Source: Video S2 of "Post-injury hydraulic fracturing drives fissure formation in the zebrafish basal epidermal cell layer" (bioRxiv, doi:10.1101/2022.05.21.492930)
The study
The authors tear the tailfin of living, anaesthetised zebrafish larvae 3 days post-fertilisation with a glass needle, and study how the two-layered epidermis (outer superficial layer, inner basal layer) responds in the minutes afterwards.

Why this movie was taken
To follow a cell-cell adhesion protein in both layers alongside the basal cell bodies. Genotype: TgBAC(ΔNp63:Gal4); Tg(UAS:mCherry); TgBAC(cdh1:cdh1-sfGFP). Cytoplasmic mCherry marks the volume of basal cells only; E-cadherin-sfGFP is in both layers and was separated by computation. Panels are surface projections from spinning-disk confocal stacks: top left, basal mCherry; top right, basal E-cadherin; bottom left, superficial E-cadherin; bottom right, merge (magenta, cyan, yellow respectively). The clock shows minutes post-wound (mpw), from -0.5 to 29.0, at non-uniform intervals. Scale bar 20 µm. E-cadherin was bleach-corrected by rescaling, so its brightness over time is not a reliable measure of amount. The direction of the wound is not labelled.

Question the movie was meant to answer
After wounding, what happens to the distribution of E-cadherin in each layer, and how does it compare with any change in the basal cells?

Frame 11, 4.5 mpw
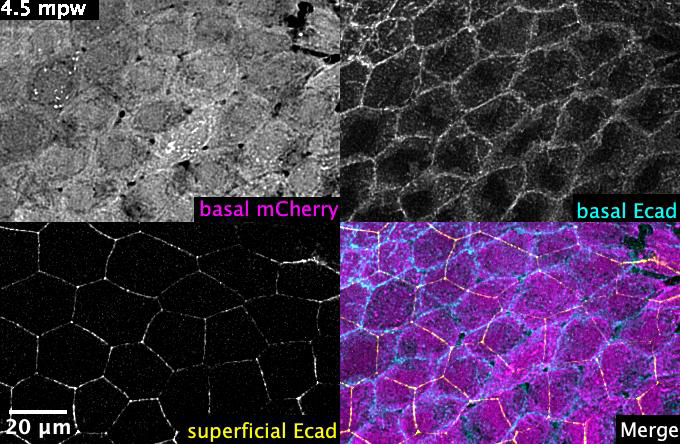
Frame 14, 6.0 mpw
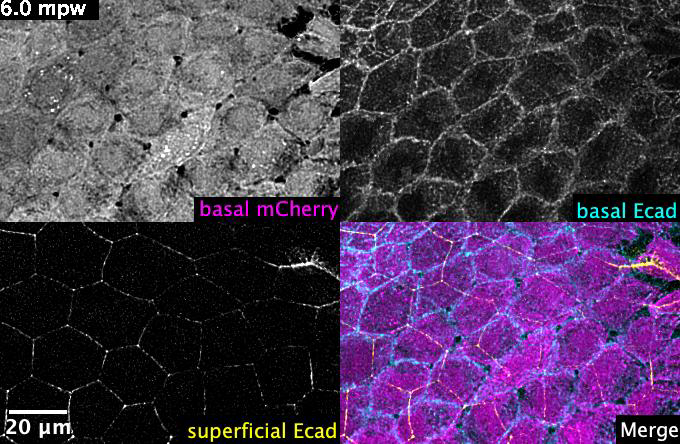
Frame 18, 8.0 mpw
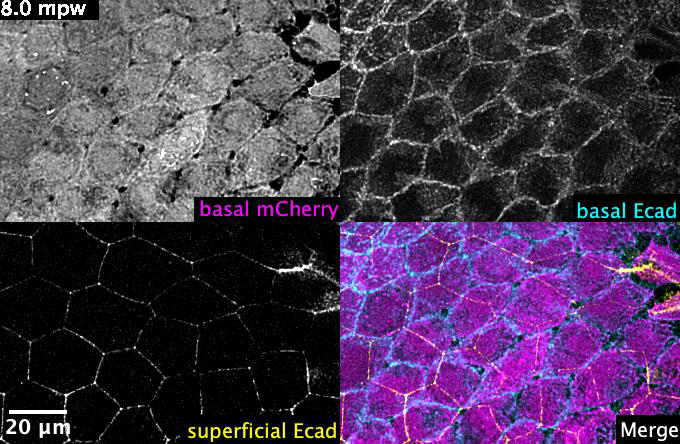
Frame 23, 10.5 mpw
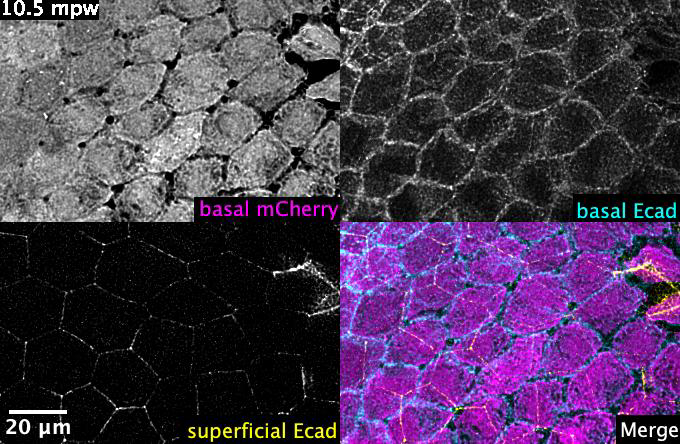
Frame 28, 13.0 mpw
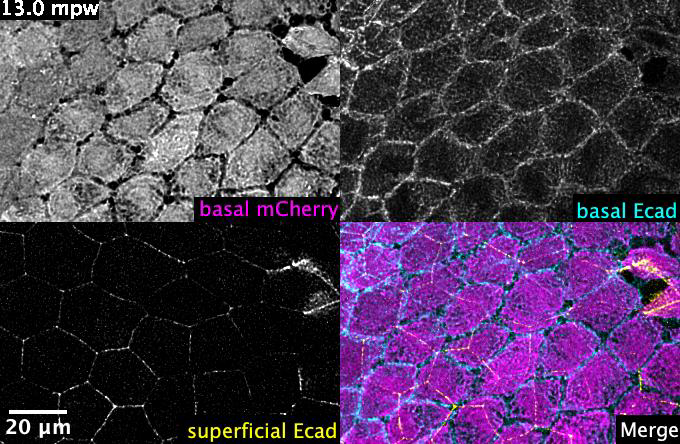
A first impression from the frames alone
Gaps between basal cells spread away from the wound after tissue movement has stopped. Seen: mCherry-free spaces appear at multicellular corners from about 3.5 mpw. They lengthen along shared sides and reach progressively more distant cell rows until about 13-14 mpw. During this time the superficial vertices barely move and the sheet hardly stretches. Inference: a second tissue-scale signal, separate from the early pull, is travelling through the basal layer. Candidates are fluid forced between cells by entry of hypotonic water (hydraulic fracture), a contraction wave, or volume loss after swelling. Opening at corners first and sides later fits pressure exploiting the weakest contacts. This movie cannot distinguish these causes.

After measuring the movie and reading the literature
Gaps between deep skin cells spread from wounds
After a zebrafish tailfin is torn, gaps open between cells of the deeper skin layer, usually at cell corners before cell sides, and spread away from the wound as the early pull toward it ends; this is the source paper's own headline finding, which it attributes to outside water forced between the cells.

The first reader saw something real, and it is the phenomenon the source paper is about. Not testable here: pressure, cell volume, or what causes the corners to go first.

In Video S2 (one larva) the skin is dragged right at 5-6 um/min, slows by 3.5 minutes and then drifts slowly back, both layers together. As the drag ends, small dark holes appear at corners where basal cells meet, scattered over much of the field. Dark area climbs from about 0.6-0.7% to 8.6% at 14 minutes while cell interiors keep their brightness. With matched windows, 37 of 38 corners opened (median 8.0 minutes) and 58 of 80 mid-sides (10.25), against 12 of 345 interior windows. Mid-sides open later farther left, equivalent to about 18 um/min, but loosely (R2 0.22); corners alone show no dependable distance order. 'Stopped' should read 'pull over': the tissue still drifts about 6 um between 3.5 and 9 minutes.

Outward spread is measurable in 3 of 3 hypotonic control fields, nearly absent in the one isotonic field, and stays near the wound in the one blebbistatin field. Dextran from the bath lies inside the gaps.

The paper reports these main elements, with larger numbers: 30 of 30 hypotonic and 0 of 11 isotonic larvae fissure; onset 6 +/- 2 minutes, 21 +/- 10 um/min, 130 um reach; corner gaps first; dextran and myosin tests. Figure 3A shows this region. Its model is hydraulic. I accept that as the main cause, with pressure inferred.

Two parts of the reader's inference need correction. The second process is not cleanly separate from contraction, since myosin inhibition shortens its reach. And gaps do not begin at 3.5 minutes: electron microscopy shows small ones at 2 minutes, about 12% of section area against about 2% unwounded. The best rival is shrinkage after osmotic swelling, measured earlier by the same group and also prevented by isotonic medium; dextran entry argues it is not the whole story.

What I did not find stated is how the end of the pull relates to the front. In 2 of 3 control fields motion ends almost at once across about 120 um and gaps arrive bin by bin afterwards; the isotonic tissue moves longer without a front. But near the wound gaps start during motion, most clearly in S1, and blebbistatin tissue also stops moving without much spread. This is a footnote to a published result, so I score it low.

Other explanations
1. Basal cell volume loss after swelling (about 10% as main cause; plausible contributor). For: in hyposmotic medium basal clusters swell about 50% and shrink over about 15 min; isosmotic media give under 6%, so the isotonic control does not separate this from water entry. Against: bath dextran fills gaps and blebbistatin restricts spread. Not tested: cell volume in these movies, which are projections.
2. Contraction wave without fluid (about 3%). For: spread needs myosin II. Against: the one isotonic larva is still pulled wound-ward, for longer, with hardly any gaps; strain in S2 is small during spread.
3. Stretch tearing by the early pull (about 1%). For: EM gaps at 2 mpw. Against: most strain precedes visible gaps, and isotonic tissue moves without fissuring.
4. Projection, focus, bleaching or mCherry redistribution (about 1%). Against: interiors unchanged; gaps real in EM and serial histology. Bleach correction is described for E-cadherin (brief).

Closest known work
Nearest: the source preprint 10.1101/2022.05.21.492930 (opened; Curr Biol 2023 per the reference list of PMC10656516). Same movie, phenomenon, corner-then-side order, speed, controls and mechanism. Left as new: nothing in the finding as written; only the alignment of motion end with the front, which I did not find stated in the parts read.
PMC7721437 Kennard & Theriot 2020 (opened, passages): same tissue and laceration; movement wave 40 um/min; swelling about 50% then shrinkage in hyposmotic medium. No fissure report in the passages returned.
PMC10656516 (opened, passages): osmotic hydraulic fracturing of adhered vesicles; same physics, not epidermis or a wound; cites the source paper.
Casares 2015 and Dumortier 2019 (cited by the source; not opened): hydraulic fracture in epithelial monolayers and early embryos.

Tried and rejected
Area threshold: baseline includes natural dark spots. First opening-time test: biased toward corners; replaced by matched windows with an interior null. Clean corner front: significant at threshold 0.15 only, not at 0.25 or 0.35. Full cell segmentation: over-split, so the final dark skeleton was used. Optical-flow calibration returned nothing; phase correlation recovered injected 1, 3, 5 px as 0.6, 2.7, 4.7 px, so slow speeds are biased low by about 0.3-0.4 px per frame. The optical flow used in checks therefore has no injected-shift calibration of its own; a check (phase correlation) agrees for S2. Subtracting a far region removed most late back-drift in S5 control (about 0 from 5 mpw), left -0.3 to -0.8 um/min in S6 vehicle, and left isotonic positive (2.2 um/min at 4.25, 0.8 at 8.25). S1 speeds and bin widths use an unverified scale-bar length. Distance against square root of time not tested: S2 field about 110 um, opening times too scattered.

